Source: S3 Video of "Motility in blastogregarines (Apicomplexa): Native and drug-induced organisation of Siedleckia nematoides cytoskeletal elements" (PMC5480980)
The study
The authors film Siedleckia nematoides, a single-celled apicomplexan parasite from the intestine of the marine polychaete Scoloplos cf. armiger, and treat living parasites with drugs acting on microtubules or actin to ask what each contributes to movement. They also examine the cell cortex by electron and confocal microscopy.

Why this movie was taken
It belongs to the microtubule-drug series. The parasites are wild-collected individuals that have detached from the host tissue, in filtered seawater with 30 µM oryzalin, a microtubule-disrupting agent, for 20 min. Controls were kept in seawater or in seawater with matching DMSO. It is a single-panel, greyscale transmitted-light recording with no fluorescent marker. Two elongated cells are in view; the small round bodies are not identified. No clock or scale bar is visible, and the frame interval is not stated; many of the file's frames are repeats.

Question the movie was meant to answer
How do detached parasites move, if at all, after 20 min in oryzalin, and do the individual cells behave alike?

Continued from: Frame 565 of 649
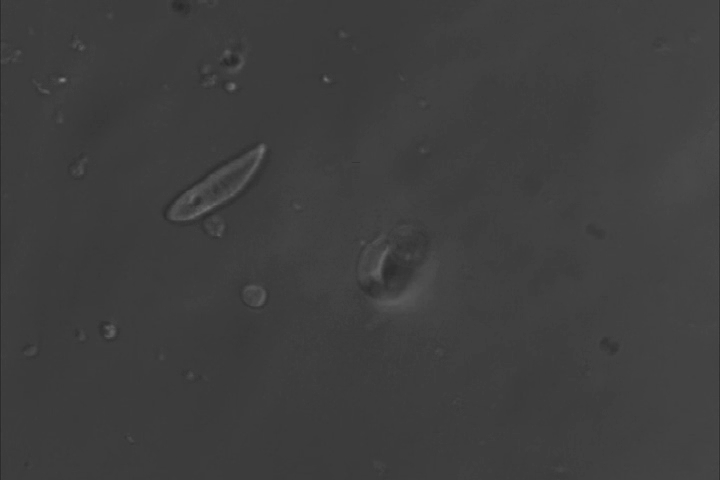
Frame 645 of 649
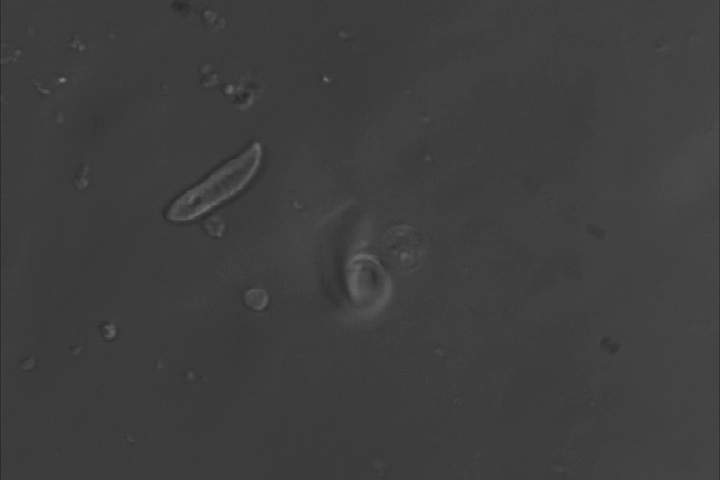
The more active cell goes from a deep U to its third tight coil, so its cortex still repeats the full bending cycle near the end of the recording in oryzalin. Its free part extends rapidly past the granular round body, slows at the end of its stroke, then foreshortens back through the viewing axis. The narrow region then reverses its curve and closes into a ring as the free part sweeps below and up the other side. Recoil could open the U, but the reversed coil probably needs new shortening on the opposite side. The cell has now folded to alternate sides about once every 130 file frames, and nearly identical postures return every second cycle, so this is a sustained rhythm.

The second cell narrows into a neck with a flared knob, then broadens to a point and bends its front, wide end nearly still. It too has lengthened and shortened repeatedly, about six times in all. The knob's repeated return suggests a real tip structure.

Both cells thus remain motile but differ in amplitude, and neither clearly glides. Surviving stable microtubules or actomyosin could sustain this bending; the movie cannot separate them.

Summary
Siedleckia nematoides is a single long cell that bends by changing the curvature of its cortex. Other work places longitudinal microtubules, actin and myosin there. Bending probably comes from shortening along one side, with recoil of the pellicle and any surviving microtubules aiding the release. No time scale is given, so I count file frames; each image is repeated for about six.

In oryzalin, the more active cell beats rhythmically. It folds to one side in a deep U (near frames 71, 195, 333, 453 and 583) and between these curls to the other, about once every 130 file frames. Successive cycles differ: the curl is a tight coil at 139, 395 and 645, but an open hook or S at 1, 253 and 519, so the same posture returns every second cycle, about 256–260 frames apart. The stroke slows at its turning points, and the free part swings through the focal plane.

The second cell keeps its wide end nearly still. Its front extends and narrows, then shortens and broadens, about six times, changing body length by up to about 15%, and its tip changes between blunt, pointed and knobbed. Its wide end creeps toward the tip by only about 7% of body length overall. Neither cell clearly travels.

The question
The movie answers this largely. After 20 minutes in oryzalin, detached cells still move, by bending, coiling and swinging without clear gliding. They do not behave alike: one makes large, regular three-dimensional strokes throughout, while the other makes small extensions and bends at its front, at its own irregular rhythm.

In the paper's seawater movie, detached cells also bend, coil and twist, so none of the active cell's large movements is unique to the drug. A control cell there repeats its shape cycle about every 2 seconds by the movie's clock. Without a clock here I cannot say whether oryzalin slowed the beat. Two cells cannot show how common each behaviour is, or whether the difference reflects drug sensitivity, age, condition or prior variation. Microtubules are not visible, so persistent bending does not show that they are dispensable; stable ones may have survived, as apicomplexan cortical microtubules can be unusually stable (PMC12795560).

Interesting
1. The active cell alternates two kinds of cycle with great regularity, and its narrow region keeps returning to nearly the same place. The control cell repeats its shape too, but turns and drifts more. Perhaps the drugged cell is loosely tethered to the glass, giving each stroke the same starting point. The rhythm is clear, the tether a guess. Gentle flow or a non-stick coating would test it.

2. The second cell's front narrows as the cell lengthens (frames 377, 475 and 593), with nearly constant projected area. This favours local extension and contraction over twisting alone. The recurring knob is probably the attachment tip, since a related Siedleckia has a club-like mucron (PMC11500723). Volumetric imaging with a membrane dye would separate extension from twisting.

3. Evenly spaced spots appear along the active cell's free part whenever it nears focus (frames 19, 243, 411, 531 and 593), and along the second cell through much of the movie. Control cells show a similar row. They are probably nuclei; my confidence is moderate, and a live DNA dye would identify them.

